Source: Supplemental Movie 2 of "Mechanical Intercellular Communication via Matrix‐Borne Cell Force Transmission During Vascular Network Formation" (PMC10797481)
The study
The authors grow human umbilical vein endothelial cells on synthetic electrospun dextran methacrylate (DexMA) fibres coated with the adhesive peptide RGD and suspended over microfabricated wells. They vary the mechanical properties of the fibres and place cells at chosen positions to study how cells and matrix affect each other.

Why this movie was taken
It films one isolated cell patterned at the centre of a suspended matrix. Cyan is LifeAct-GFP (F-actin), magenta is rhodamine-labelled fibres, and white is 1 µm fluorescent beads embedded in the fibres as position markers. Title cards name the condition; the first reads "Low Stiffness, Intermediate Density". The legend lists low stiffness (0.724 kPa) and high stiffness (19.7 kPa); whether an intermediate stiffness is also shown is unsure. Frames are confocal maximum projections every 10 min for about 12 h, starting just after patterning, with a printed clock (h:min). Scale bar 100 µm.

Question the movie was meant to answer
How do the shape and position of a single cell, and the fibres and beads around it, behave over time at each matrix stiffness?

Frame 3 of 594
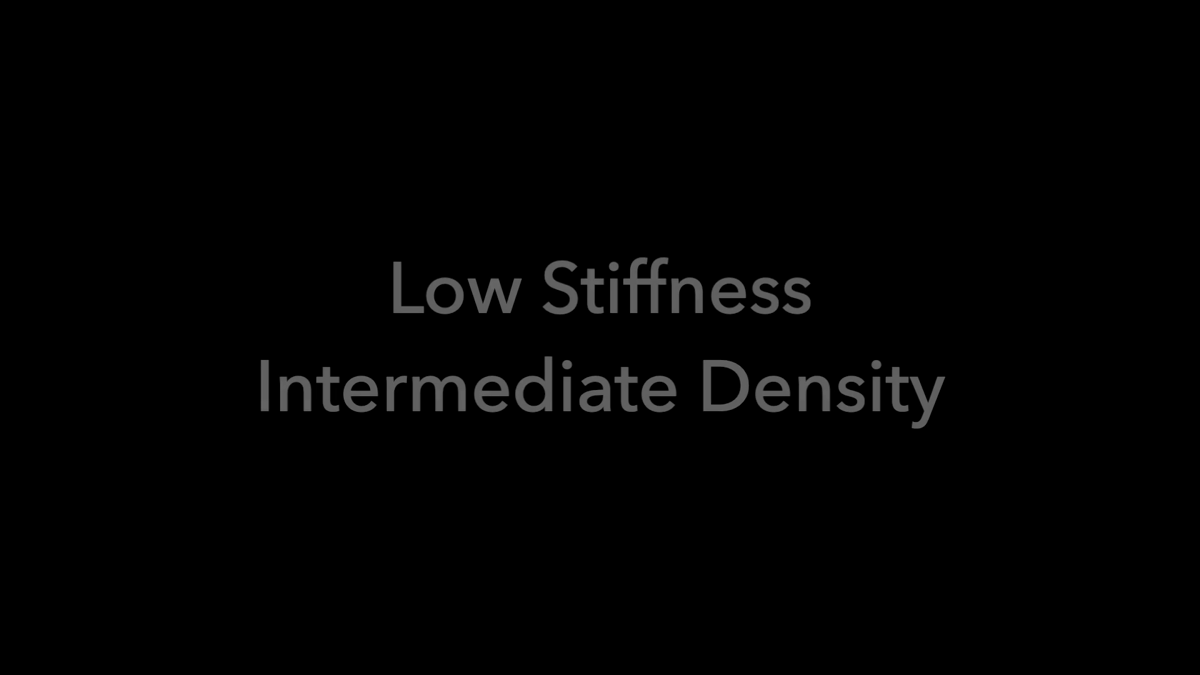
A single human umbilical vein endothelial cell, isolated from its neighbours, is about to pull on a suspended web of synthetic DexMA fibres. The cell holds the fibres through integrins that bind the RGD peptide coating. Inside it, actin polymerisation pushes protrusions outward along fibres, while myosin II contracts actin bundles and passes tension through the adhesions into the matrix. LifeAct-GFP will report F-actin and so the cell's outline and protrusions; the rhodamine-labelled fibres and their embedded beads will report how far that tension displaces the matrix.

Cell and matrix should act on each other. In other fibrous matrices, cells draw soft fibres inward, gathering ligand around themselves, whereas stiff fibres resist and keep their layout. Because DexMA is synthetic and probably not degraded by the cell, fibre movement here should mostly reflect force rather than proteolysis. Whether a lone cell generates enough force to reorganise this network, and whether doing so changes its spreading or migration, is what the experiment probes.

The present frame is only a title card naming low stiffness (0.724 kPa in the legend) and intermediate density. No cell, fibre or bead is visible yet, so the starting state of adhesion, spreading and matrix tension is still unknown.

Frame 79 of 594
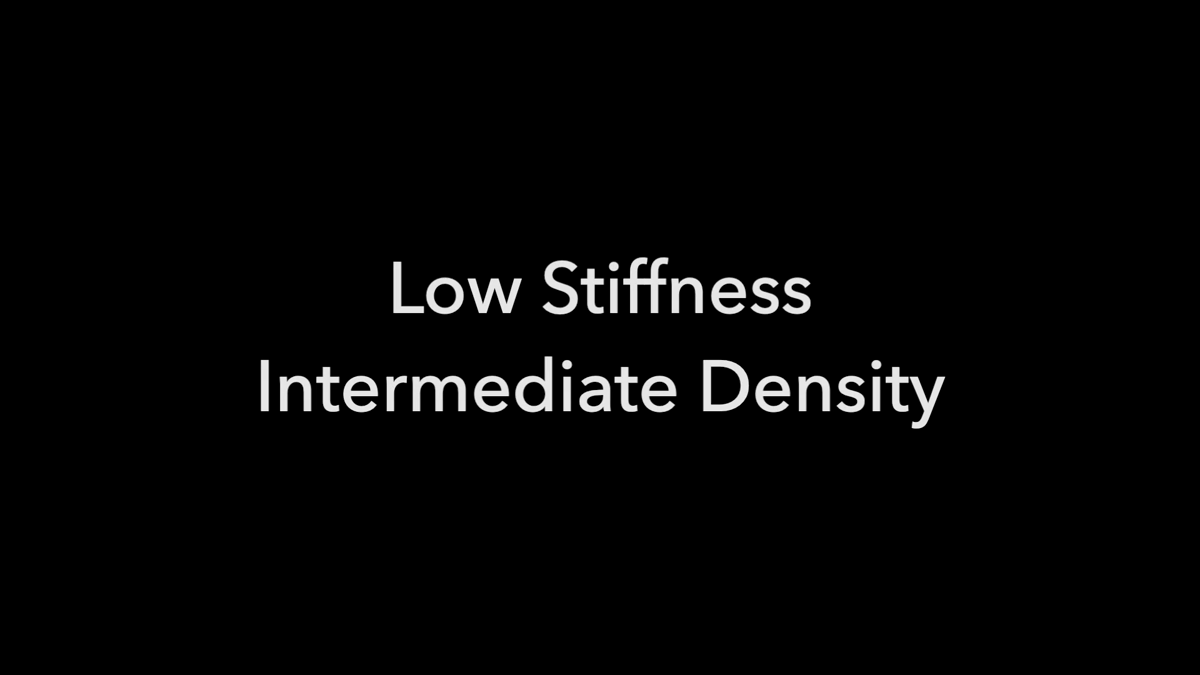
The cell and its matrix have not come into view yet: only the title card for low stiffness and intermediate density is showing, so no biological time has passed and nothing can be said about adhesion, spreading or force.

When imaging begins, just after patterning, the useful baseline will be how far the endothelial cell has already spread and whether the fibres and beads beside it are still evenly laid out. A rounded cell in an undisturbed network would mean that any later bead movement toward it can be credited to contraction built up during the recording. Fibres already gathered around it would mean that pulling began before the first image, and the later displacements would then underestimate the total.

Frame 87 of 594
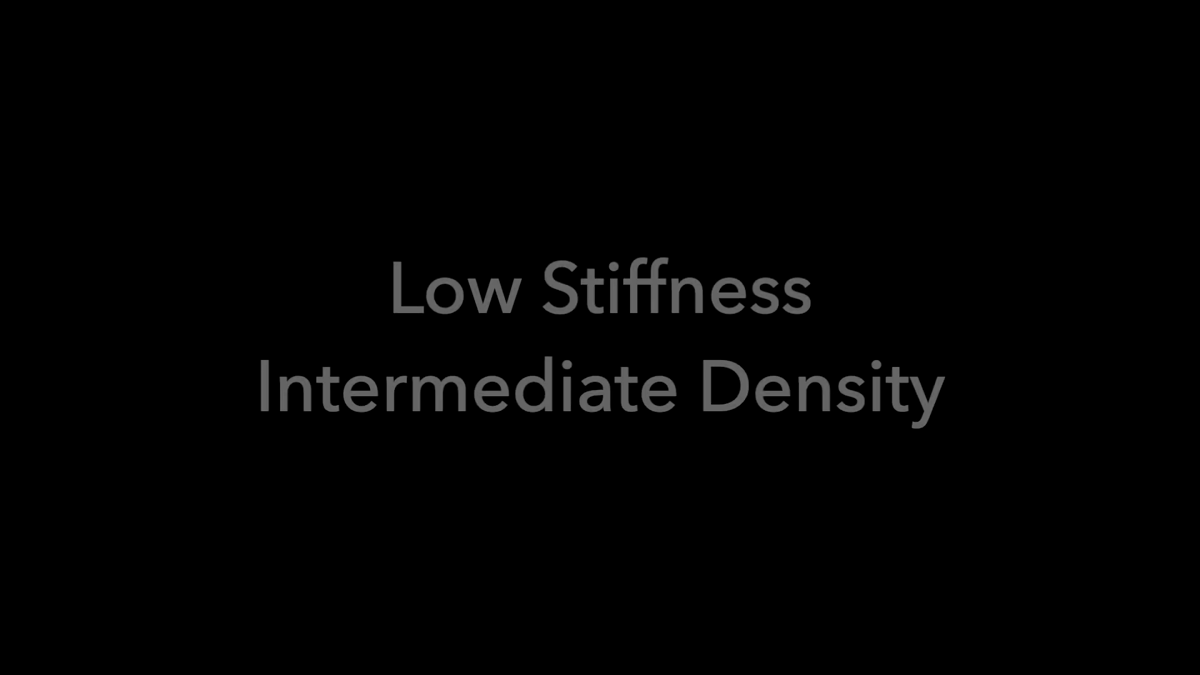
The endothelial cell and its fibres are still out of view: the low-stiffness, intermediate-density title is only fading out, so no recorded biological time has passed and the state of adhesion, spreading and matrix tension remains unknown.

Once the cell appears, the beads can help separate two behaviours that would look alike from the LifeAct-GFP outline alone. If the cell contracts against soft fibres, beads on several sides should converge on it, with those nearest moving furthest. If it migrates instead, the cell body should shift relative to beads lying beyond its reach, although it may tug nearby ones as it goes. Beads all moving together in one direction would more likely mean stage drift or a sagging matrix than cell-generated force.

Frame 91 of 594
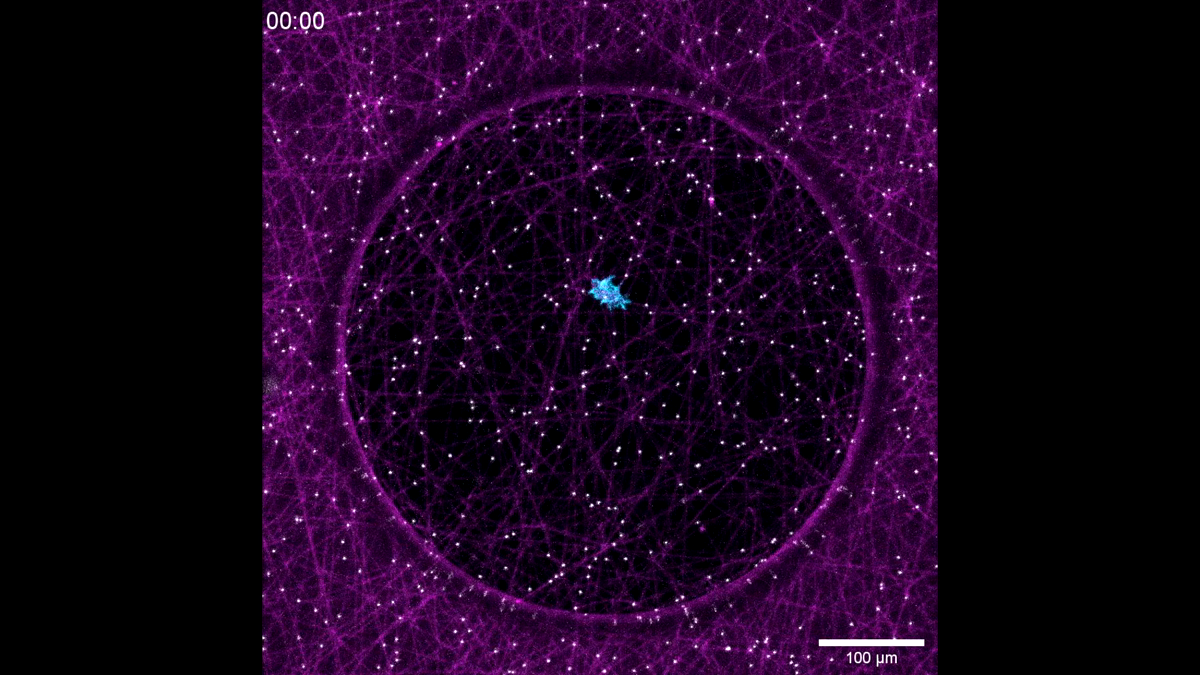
The endothelial cell has attached but barely spread at 00:00: its LifeAct-GFP signal forms a compact, spiky body roughly 30–40 µm across, with short F-actin-rich protrusions on several sides and no clear front. This fits a cell in early spreading, probably testing nearby fibres through new RGD–integrin adhesions before choosing where to extend, though a single frame cannot show whether these tips are growing or retracting.

The soft network beside it looks close to undisturbed. Fibres cross in many directions without converging on the cell, and the beads around it are scattered, so any pulling before this image was probably slight, and later inward bead movement can mostly be credited to force built up from here on.

The cell sits about 55 µm off the centre of a roughly 500 µm well, so the suspended fibres around it are anchored at the rim, well beyond its present reach.

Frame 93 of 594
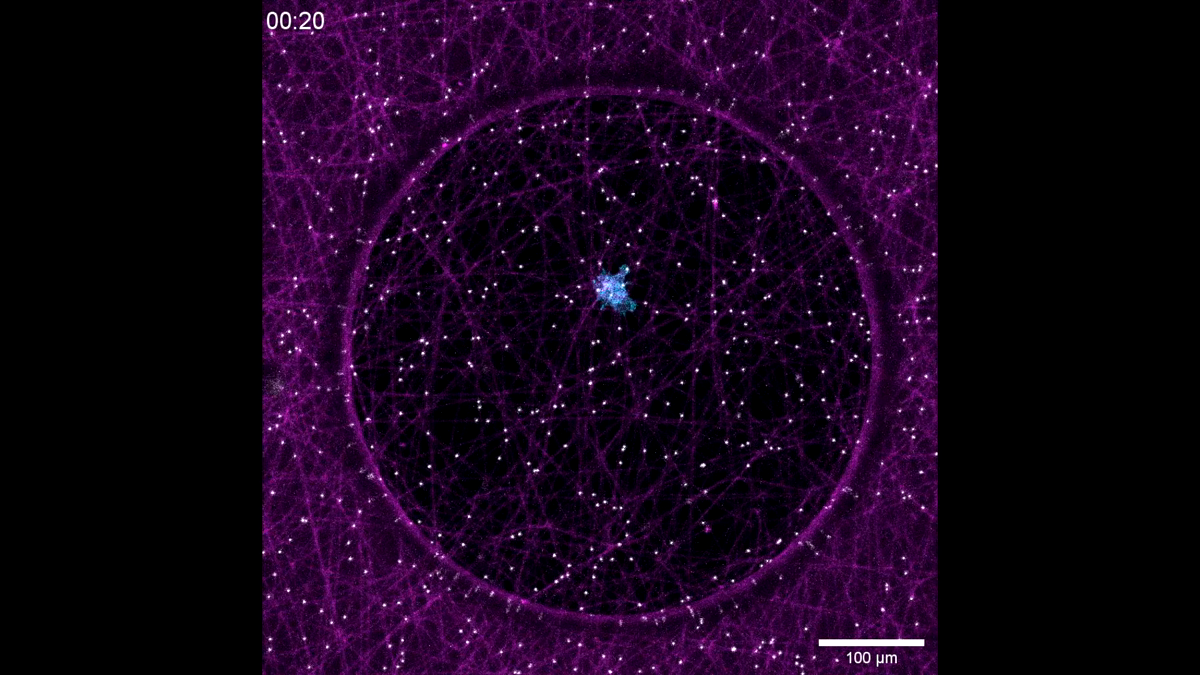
The endothelial cell is already contracting the soft matrix while it spreads. Over 20 min, once the slight stage drift shared with the well rim is subtracted, beads on all sides of the cell move toward it, mostly by 3–5 µm and by up to 7 µm for the nearest. One flank yields most, and even beads nearly 100 µm away shift by 3–5 µm. Displacement falls with distance, to about 1 µm beyond 150 µm. This convergence fits contraction rather than sagging or migration, and the cell body has hardly moved relative to the rim.

The likely mechanism is myosin II pulling actin back through RGD–integrin adhesions, with the connected fibres relaying that tension far beyond the cell's edge. The spiky outline reorganises into broader lobes on opposite sides, so the cell still has no single front. The denser fibre and bead signal within its footprint suggests it is gathering matrix beneath itself, which would raise local ligand density, although overlap in the projection could contribute.

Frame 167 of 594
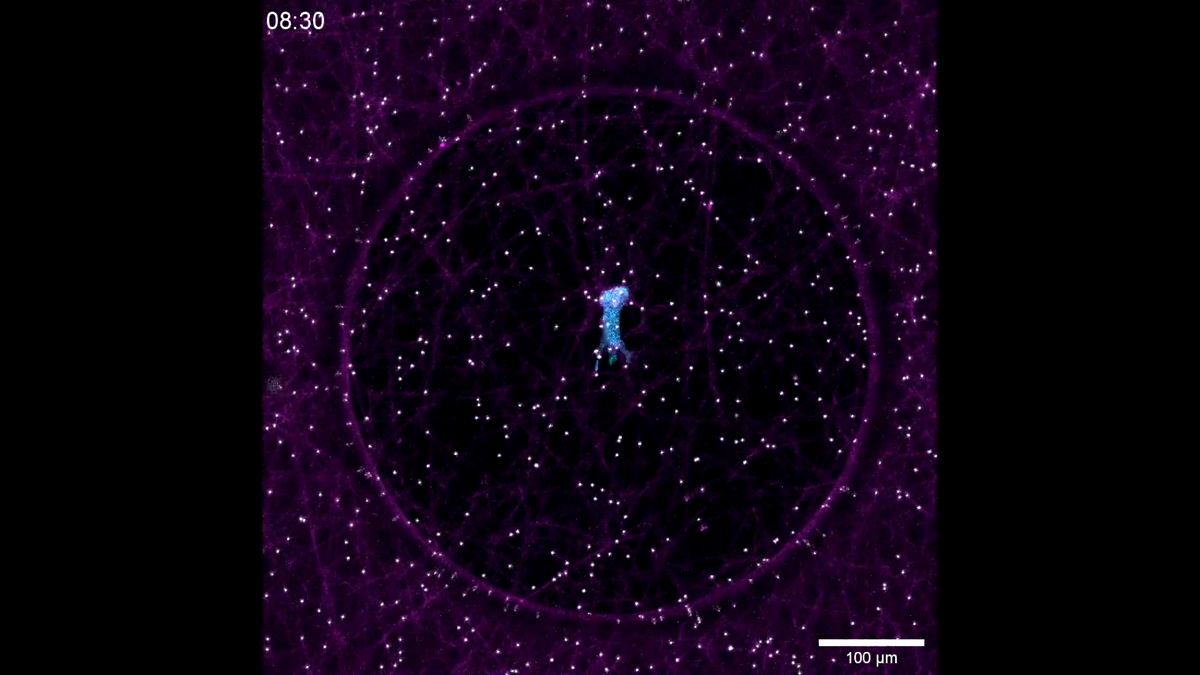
The endothelial cell first gathers soft matrix, then collapses into a ball, and finally breaks symmetry. By 01:40 beads 60–150 µm away lie 8–9 µm closer and the fibres around the cell point at it. Between 02:10 and 02:30 it rounds to about 25 µm with intense LifeAct-GFP signal, while beads on its flanks are pulled in another 2–3 µm, and it stays round through 07:30. Contractility probably outweighed what compliant fibres could support, so protrusions withdrew. About five hours of rounding without division argues against mitosis, and the later extension against death.

The matrix then springs back in part. About half an hour after the collapse the beads start to move outward, losing roughly a quarter of their inward displacement by 03:00 and about 40% by 07:10, probably as adhesions let go and tension eases. The rest stays recruited, held by residual tension or by entanglement. On similar DexMA fibres, endothelial networks left largely permanent deformation after lysis (PMC6327038).

Between 07:30 and 08:30 the cell elongates to about 75 µm toward the well centre, its original end barely shifting, so this is polarised spreading more than migration. Beads ahead and behind move 3–4 µm toward it again, so the new adhesions are probably pulling. The dimmer fibres elsewhere probably reflect photobleaching, not degradation.

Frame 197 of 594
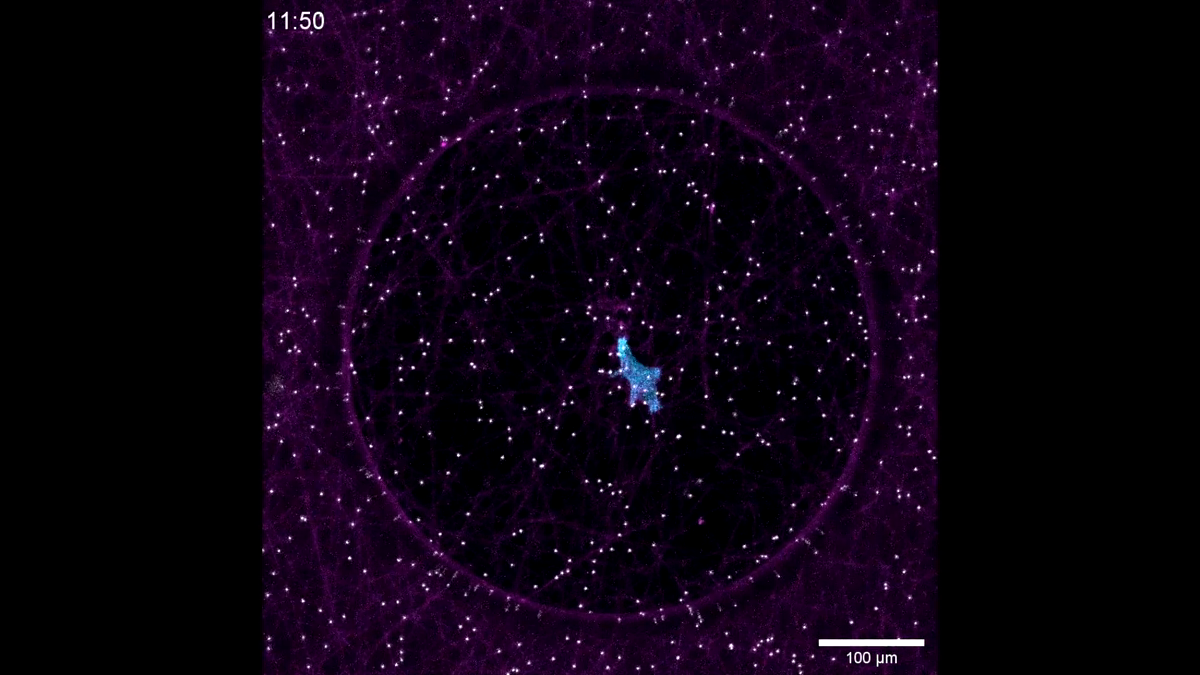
The endothelial cell has turned its polarised stretch into true migration, pulling its rear free and crossing the well centre. Through 09:00 the old end stays nearly fixed while the front extends. By 10:10 that end has narrowed to a tail and let go, and from 08:30 to 11:50 the body travels roughly 60 µm (about 15–20 µm/h). The front has several short prongs that compete: a fork at 09:40 gives way to a turn to one side, probably as adhesions on that side hold and pull better.

Where the cell sat rounded, it leaves a dense knot of fibres and clustered beads. The knot is not at rest: its beads are drawn about 10–14 µm in the cell's direction of travel by 11:50, so the departing cell still pulls on it. It stays gathered, but under that load its persistence cannot show whether the fibres are lastingly entangled. Beads around the front lie within or against the cell, suggesting that it also gathers matrix as it advances. It stays elongated and does not round up again, so the recruited fibres may now give it firmer support.

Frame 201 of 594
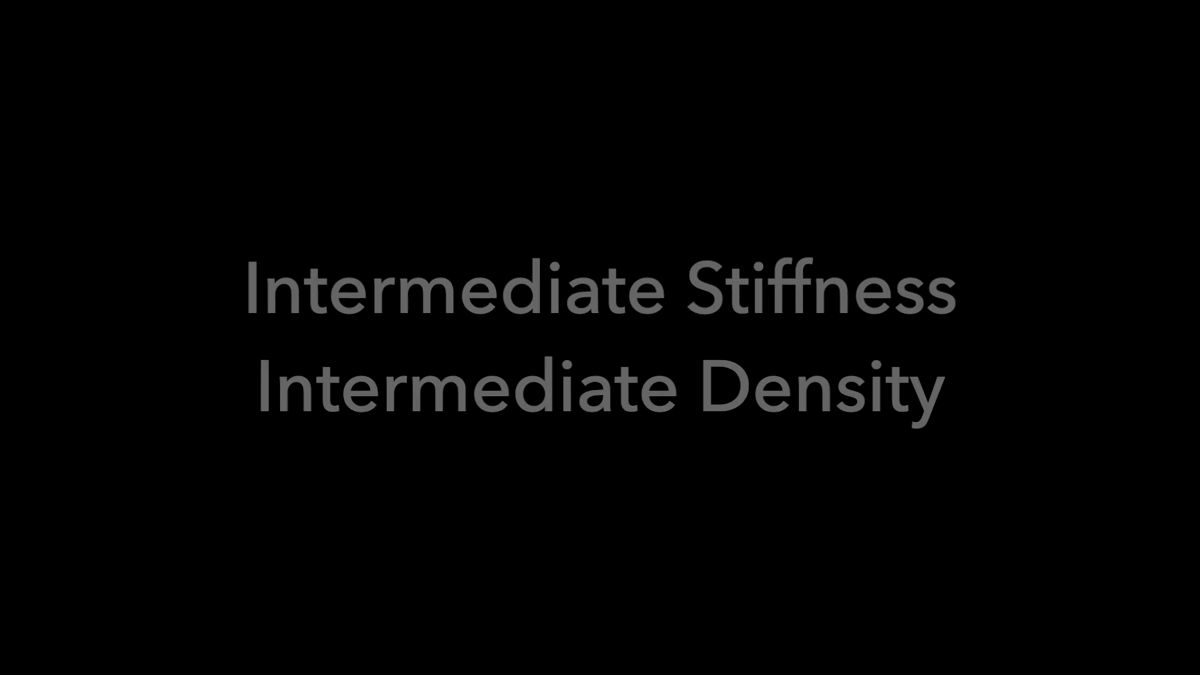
The low-stiffness endothelial cell is barely advancing when its record ends at 12:00. In the last 10 min its leading prong extends about 4 µm and its tail follows by about 3 µm, but that prong reaches no further than it did half an hour before and the body has moved only 1–2 µm over that time, so migration has slowed or paused. The fibre knot it left behind stays gathered, and the beads in it all follow the tail by just over 1 µm, a small but shared shift that suggests tension still reaches them. Over 12 h this cell recruited soft matrix, rounded up, then polarised and left, without returning to its first spread shape.

The new title card settles that an intermediate stiffness is included, with the nominal fibre density unchanged. No cell is visible yet. If compliance caused the early recruitment and collapse, stiffer fibres should yield less to the same myosin force, so beads should move less and protrusions should probably keep their hold longer. One cell per condition can illustrate this but not prove it.

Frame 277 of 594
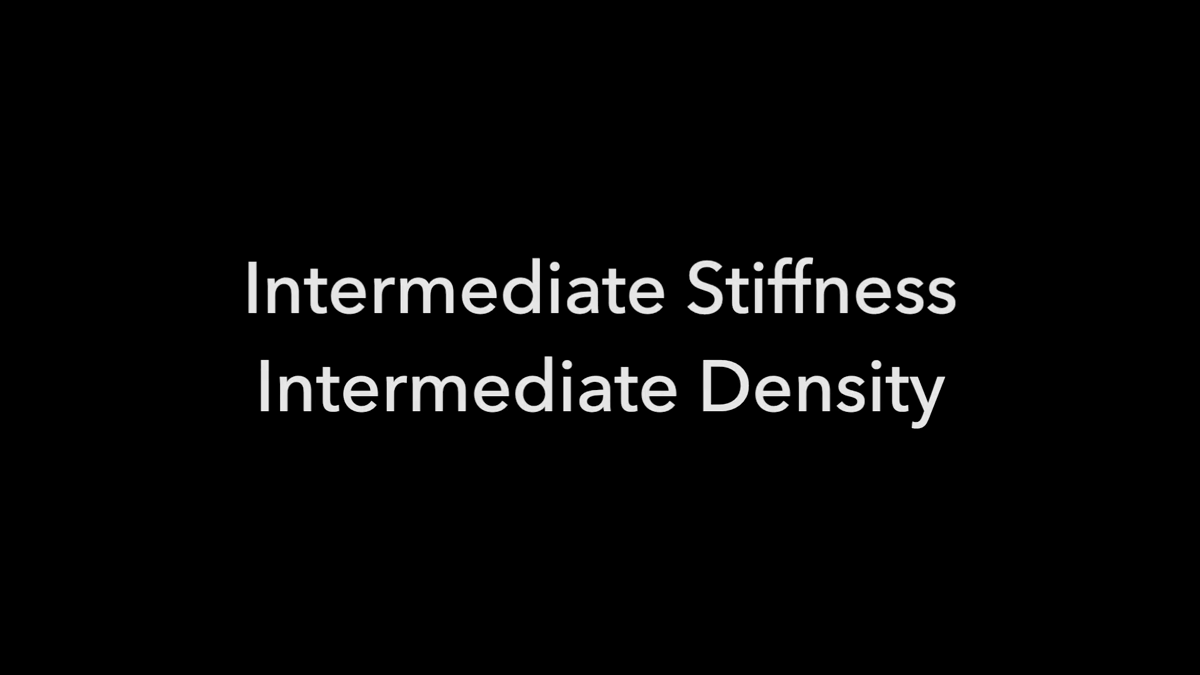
The intermediate-stiffness cell and its fibres are still out of view behind the title card, so no biological time has passed and its adhesion, spreading and pull on the matrix remain unknown.

When this cell appears, the soft-matrix record offers two reference points: nearby beads drawn in by 3–7 µm within 20 min, and a rounded cell by 02:30. Smaller bead movements here would not by themselves mean a weaker cell, because a stiffer fibre moves less under the same force. In other systems, cells on stiffer substrates often strengthen their integrin adhesions and raise myosin tension, so this cell could pull harder yet displace less. The more telling sign will be whether its protrusions keep their hold while the matrix around it is being recruited, or whether it too collapses before polarising.

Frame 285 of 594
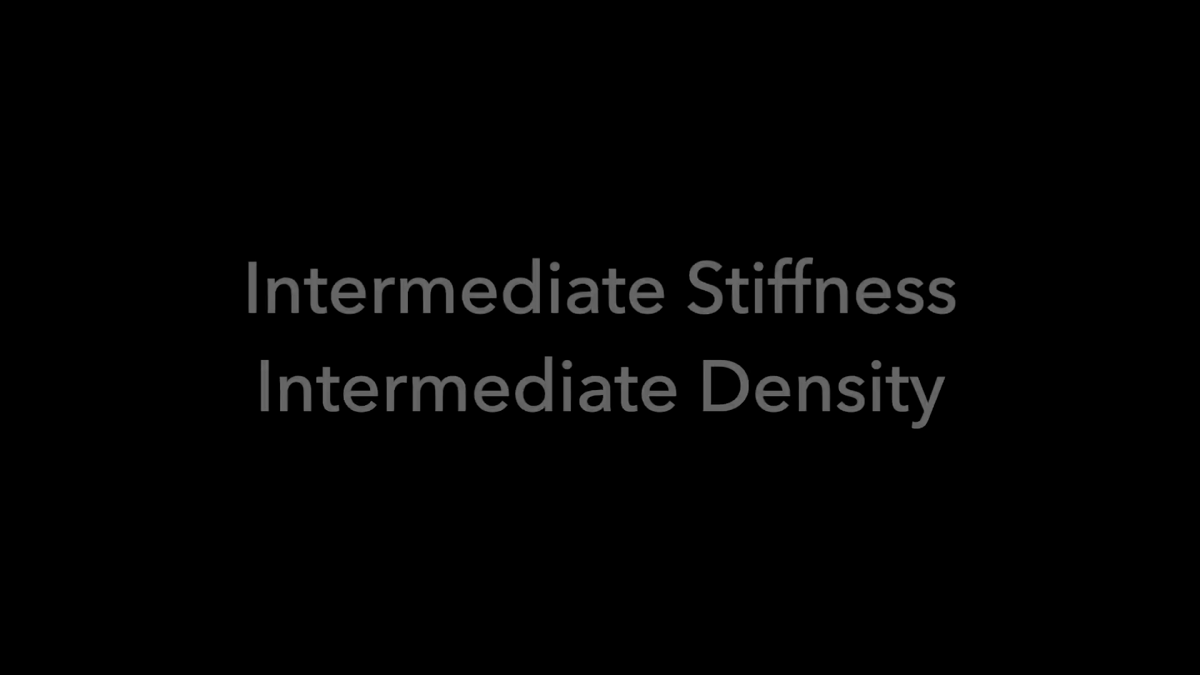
The intermediate-stiffness cell and its matrix are still hidden while the title fades out, so no recorded biological time has passed and its adhesion, spreading and pull on the fibres remain unknown.

The first image of this cell will matter because the two cells may not start alike. The soft-matrix cell began compact and spiky in a nearly undisturbed network. If this one is already more spread at 00:00, stiffer fibres may have let its RGD–integrin adhesions mature sooner, but it could equally have attached earlier during patterning. Bead movement over the first few frames is therefore a fairer comparison than starting shape. A further useful test is recoil: if a protrusion lets go and nearby beads spring back, the fibres were stretched elastically. The soft matrix gave a mixed answer, recovering about 40% of its displacement while its cell was round and then being pulled in again.

